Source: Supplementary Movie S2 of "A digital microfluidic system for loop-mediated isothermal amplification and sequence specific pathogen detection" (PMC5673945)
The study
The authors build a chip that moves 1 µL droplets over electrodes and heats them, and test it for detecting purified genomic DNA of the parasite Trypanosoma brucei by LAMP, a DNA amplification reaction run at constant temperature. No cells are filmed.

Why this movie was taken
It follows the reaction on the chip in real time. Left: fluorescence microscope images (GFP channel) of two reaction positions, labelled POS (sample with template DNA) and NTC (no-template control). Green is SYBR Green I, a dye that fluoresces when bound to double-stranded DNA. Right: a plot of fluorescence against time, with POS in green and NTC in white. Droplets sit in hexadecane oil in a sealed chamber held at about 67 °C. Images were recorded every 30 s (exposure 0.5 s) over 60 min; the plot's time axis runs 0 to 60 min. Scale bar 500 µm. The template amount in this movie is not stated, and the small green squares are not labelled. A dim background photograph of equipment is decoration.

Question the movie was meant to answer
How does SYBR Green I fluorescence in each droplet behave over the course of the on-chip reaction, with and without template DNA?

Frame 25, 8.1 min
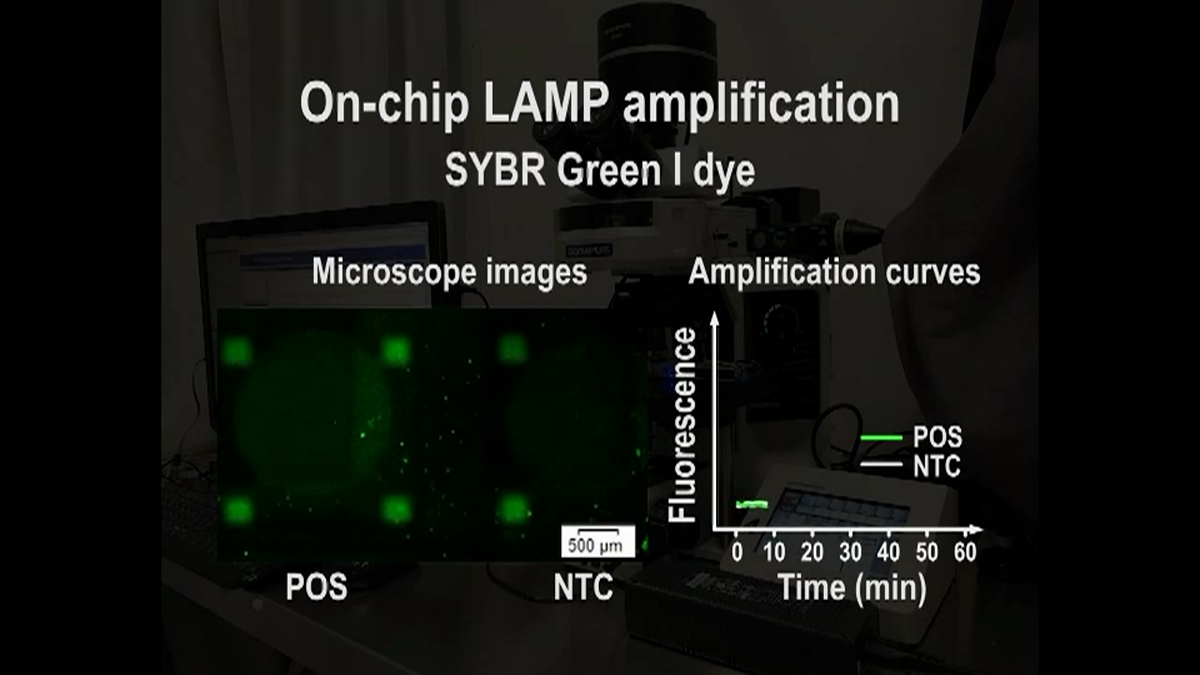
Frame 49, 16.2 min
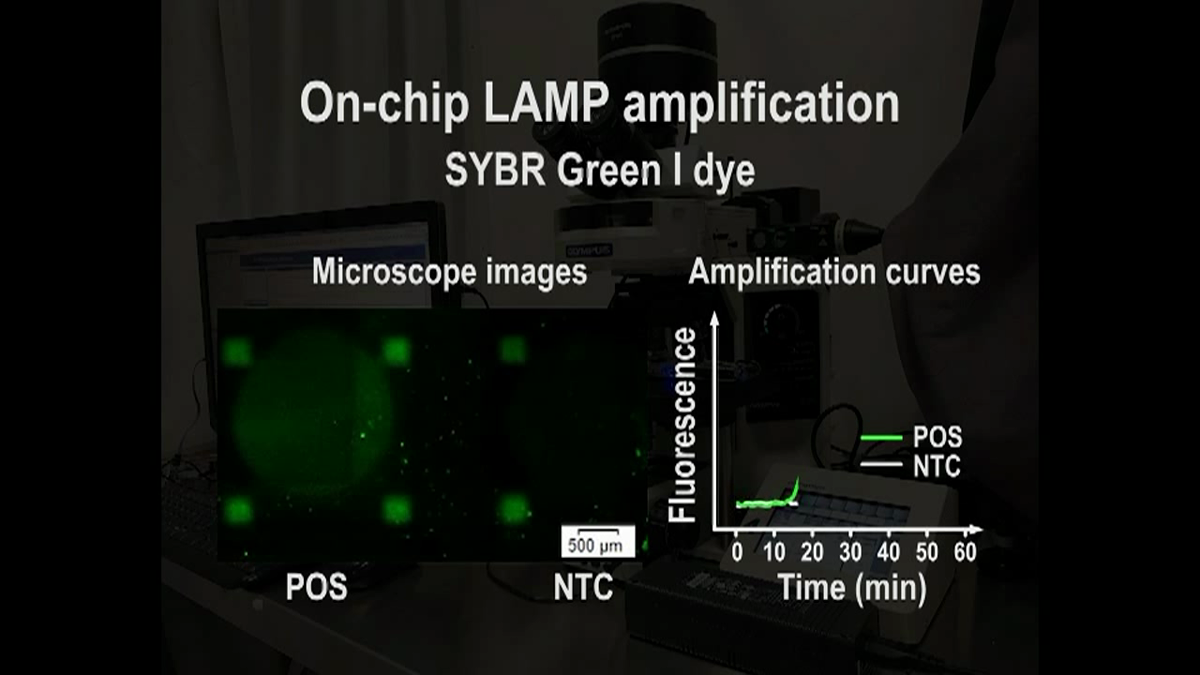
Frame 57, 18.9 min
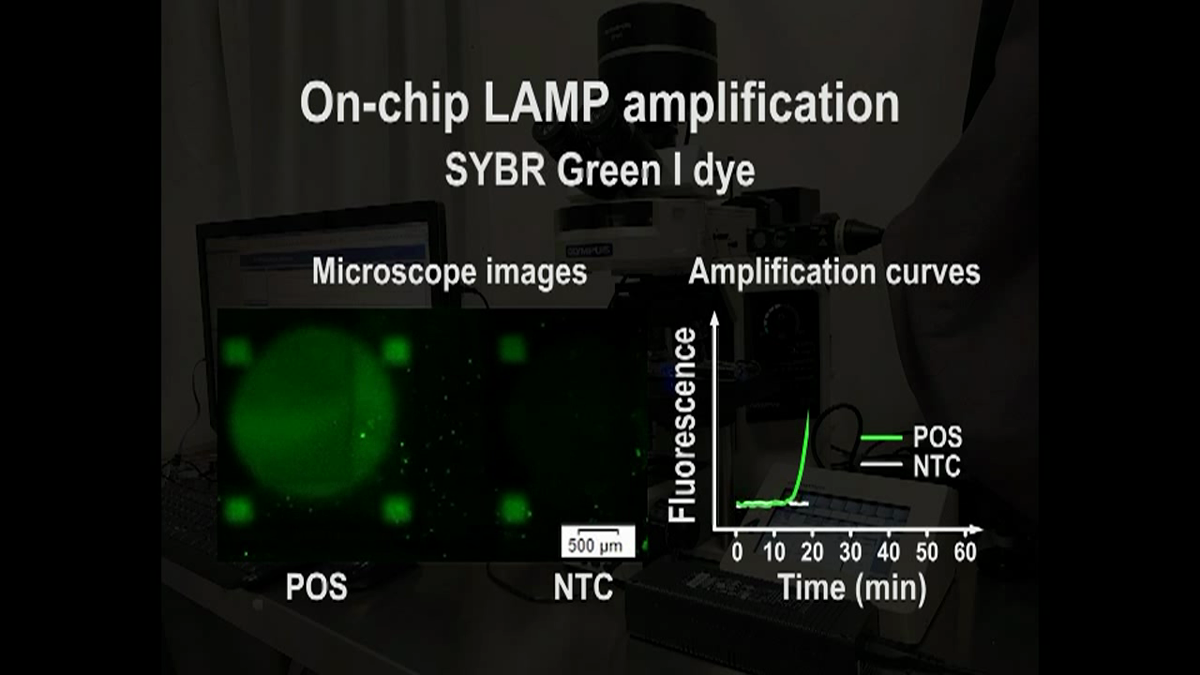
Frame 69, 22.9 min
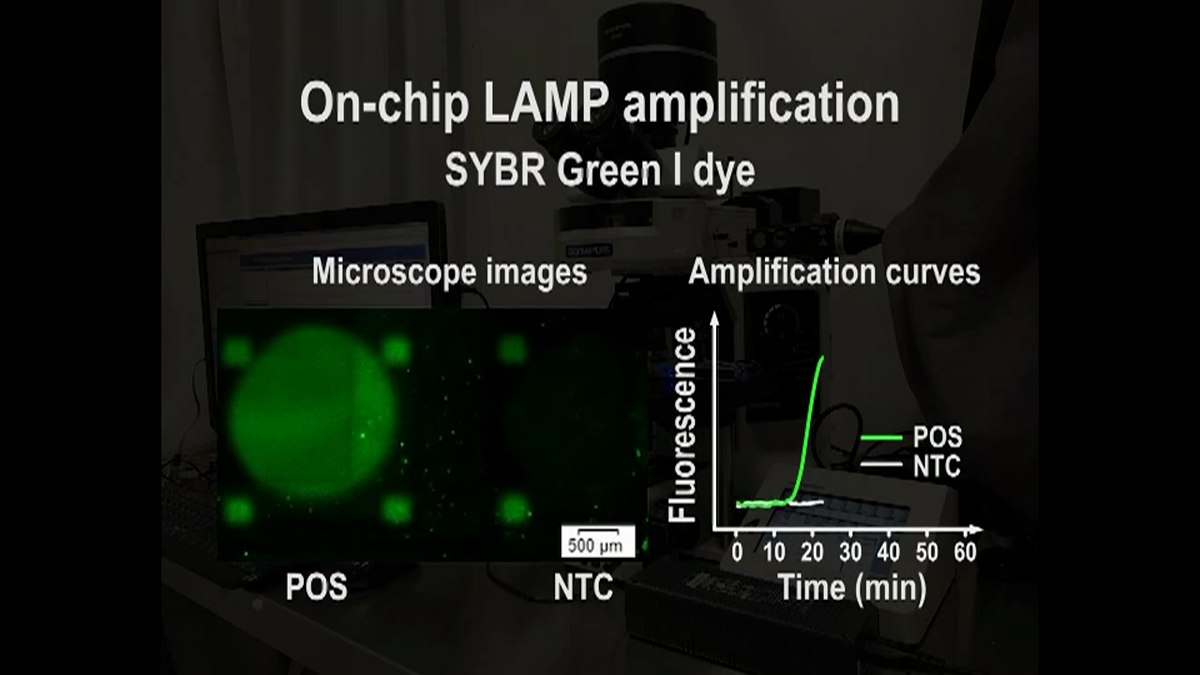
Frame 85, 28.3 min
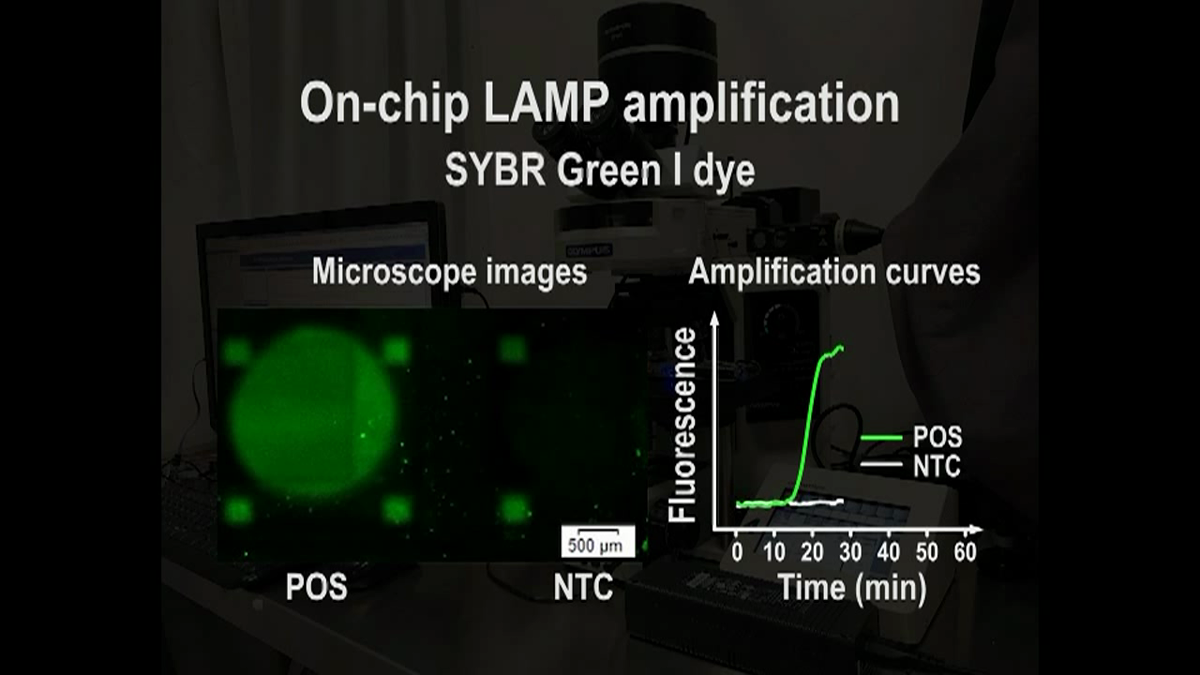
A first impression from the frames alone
Amplification becomes visible first in one elongated tongue, not evenly through the droplet. Frames: by 15.2-16.2 min a band about 0.4 mm wide and 1 mm long, anchored at the droplet edge, brightens ahead of the rest (notes: about threefold gain at 16.2 min, 1.6-fold at 18.9 min). It was no brighter before onset and hardly widens. The squares outside stay nearly constant, so illumination is an unlikely cause. Knowledge: near onset LAMP signal grows exponentially, so a few-fold signal lead equals one or two doublings. A modest local excess of template, slightly earlier initiation or a small temperature difference would be enough. Inference: the long shape, parallel to the row of positions, suggests template or reagent streaked by droplet movement or merging and never fully mixed. If template was scarce, the tongue could instead be the descendants of a few early-starting molecules, since short amplicons could diffuse a few tenths of a millimetre during the lag. A droplet-average onset time would then depend on mixing or initiation noise as well as template amount. The background does not mention such unevenness.

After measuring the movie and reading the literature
DNA amplification lights up one streak first
In the one positive droplet filmed (1 of 1), amplified DNA becomes visible about 1.3-1.5 minutes early in a streak roughly 0.5 mm wide and over 1 mm long; the cause is untested, but unevenly spread DNA in an unstirred droplet fits best, and the whole-droplet reading shifts by only about 0.2 minutes.

This rests on one droplet (1 of 1), and no file available can repeat it or test its cause.

The movie follows DNA amplification in a flattened microlitre droplet, with a dye that glows on double-stranded DNA. A uniform droplet should brighten everywhere at once. This one does not. From about 14.5 min a streak appears at the edge facing away from the control droplet and reaches inward. With each pixel scaled to its own plateau, it leads the rest about twofold between 14.8 and 16.2 min: 2.3-2.5 on chosen regions, 1.8-2.0 on unselected blocks. Its 4 blocks reach half-maximum at 17.4 +/- 0.3 min and the 17 outside blocks at 18.7 +/- 0.2, with no overlap. It is about half a millimetre wide and over a millimetre long, bends at its tail, and does not widen. A scan in 24 directions finds one peak, there.

It is not simply fixed optics. Its contrast over the flanks rises from 0.9 to 20-22 counts, while the same mask on the control droplet shows nothing; the fence squares do not brighten with it and nothing moves by a pixel. Some findings complicate the picture. A small excess exists before onset, and a raw excess of 12-20% remains on the plateau, so the lead shrinks (1.06 at 34 min) rather than vanishing cleanly. The rest of the droplet also has a gentle gradient, slowest at the top.

The cause is inferred. The lead equals about one doubling, so roughly twice as much starting DNA would do. By textbook diffusion estimates, dye, primers and enzyme would blur past the streak's width during the lag, while DNA would not, and heat evens out in about a second. No mixing step after loading is described. Against this, the mix was prepared off-chip, and the last step into the spot runs across the streak, not along it. A cluster of early-starting molecules or a slightly faster local reaction is not excluded.

The practical effect is small: the droplet's half-rise shifts by 0.15-0.2 min.

The paper plots droplet averages only and does not mention unevenness, though one end-point droplet in Fig. 7b looks uneven. Poor mixing on such chips is already published (PMC9028060). What remains new is one example of a local onset lead inside an undivided droplet: real, modest, and of a known kind.

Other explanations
1. Stochastic early starters with local amplicons: about 0.22. For: delayed LAMP initiation is published (PMC6976701); the copy number here is not stated. Against: one founder would give a round patch of ~0.2 mm spread, not a >1 mm line; several in a row, or flow, are needed. The paper's positive reproducibility runs use 1,000 copies, and Table S1 lists four target loci on one chromosome, which would make starts numerous if this droplet is one of them.
2. Reagent or enzyme streak giving a slightly faster reaction: about 0.12. For: a ~5-6% rate advantage through the lag would suffice (inference); the streak's apparent doubling time was shorter (0.76 against 0.95-1.07 min, coarse); a lasting signal excess fits too. Against: primers, dye and enzyme should have blurred past the streak's width.
3. Local temperature: about 0.05. Against: heat crosses 0.4 mm of water in about a second (established knowledge). No temperature map exists.
4. Optical, display or compression artefact: about 0.05. For: small pre-onset excess (5.8%) and late excess (12%) at the same place allow a minor fixed optical part. Against: contrast goes from 0.9 to 20-22 counts and back to 9, and the same mask on NTC shows nothing.
5. Carry-over liquid from an earlier droplet, or precipitate scattering light: about 0.06. For: Fig. 7a shows precipitate after reaction and some excess persists. Against: most of the lead fades.

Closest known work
Nearest opened: PMC9028060 (passages), digital-microfluidic LAMP. It states that laminar flow means merging droplets does not immediately mix or even out molecules, and adds active mixing that improves the fluorescence readout. Same: poor mixing on this kind of chip. Differs: merged reagents; the passages read map no onset time within a droplet.
PMC10967776 (opened, passages): LAMP on a paper membrane gives discrete bright spots, counted. Same: product stays local. Differs: the membrane confines it; spots, not a streak in free liquid.
PMC6976701 (opened, passages): delayed initiation makes LAMP timing vary at low copy number. Differs: between replicates, not within one volume.
PMC5539496 (opened, passages): review; mixing only as a droplet operation.
PMC5713054, PMC7144905, PMC12774662 (openings only): DMF-LAMP with on-chip mixing; single-molecule LAMP kinetics; doubling-time theory.
Left as new: one example of a local onset-time lead inside an undivided, pre-mixed LAMP droplet. The nine searches match titles and abstracts only, so absence is weak evidence.

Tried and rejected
- Electrode edge or bright strip: plateau scaling removes the strip, not the streak.
- Illumination, drift, saturation: rejected; the same mask on NTC shows no streak.
- Biased droplet reading: whole-droplet half-rise 18.54 min with the streak, 18.70 without; 18.61 and 18.81 with the late plateau. The shift is 0.15-0.2 min, so the reader's concern is minor here.
- My first statement that the lead disappears by 34 min was withdrawn: it was partly built in by scaling to frames 79-105.
- Faster growth in the streak (0.76 against ~1 min doubling): too coarse with unevenly repeated frames to claim or dismiss.
- Apparent narrowing after 21 min: expected as surroundings catch up, not read as contraction.
- Droplet-edge tracking failed on the left before onset (returned the search limit); not used.
- Outward motion of fixed-level contours cannot be told from later local onset; no moving front claimed.

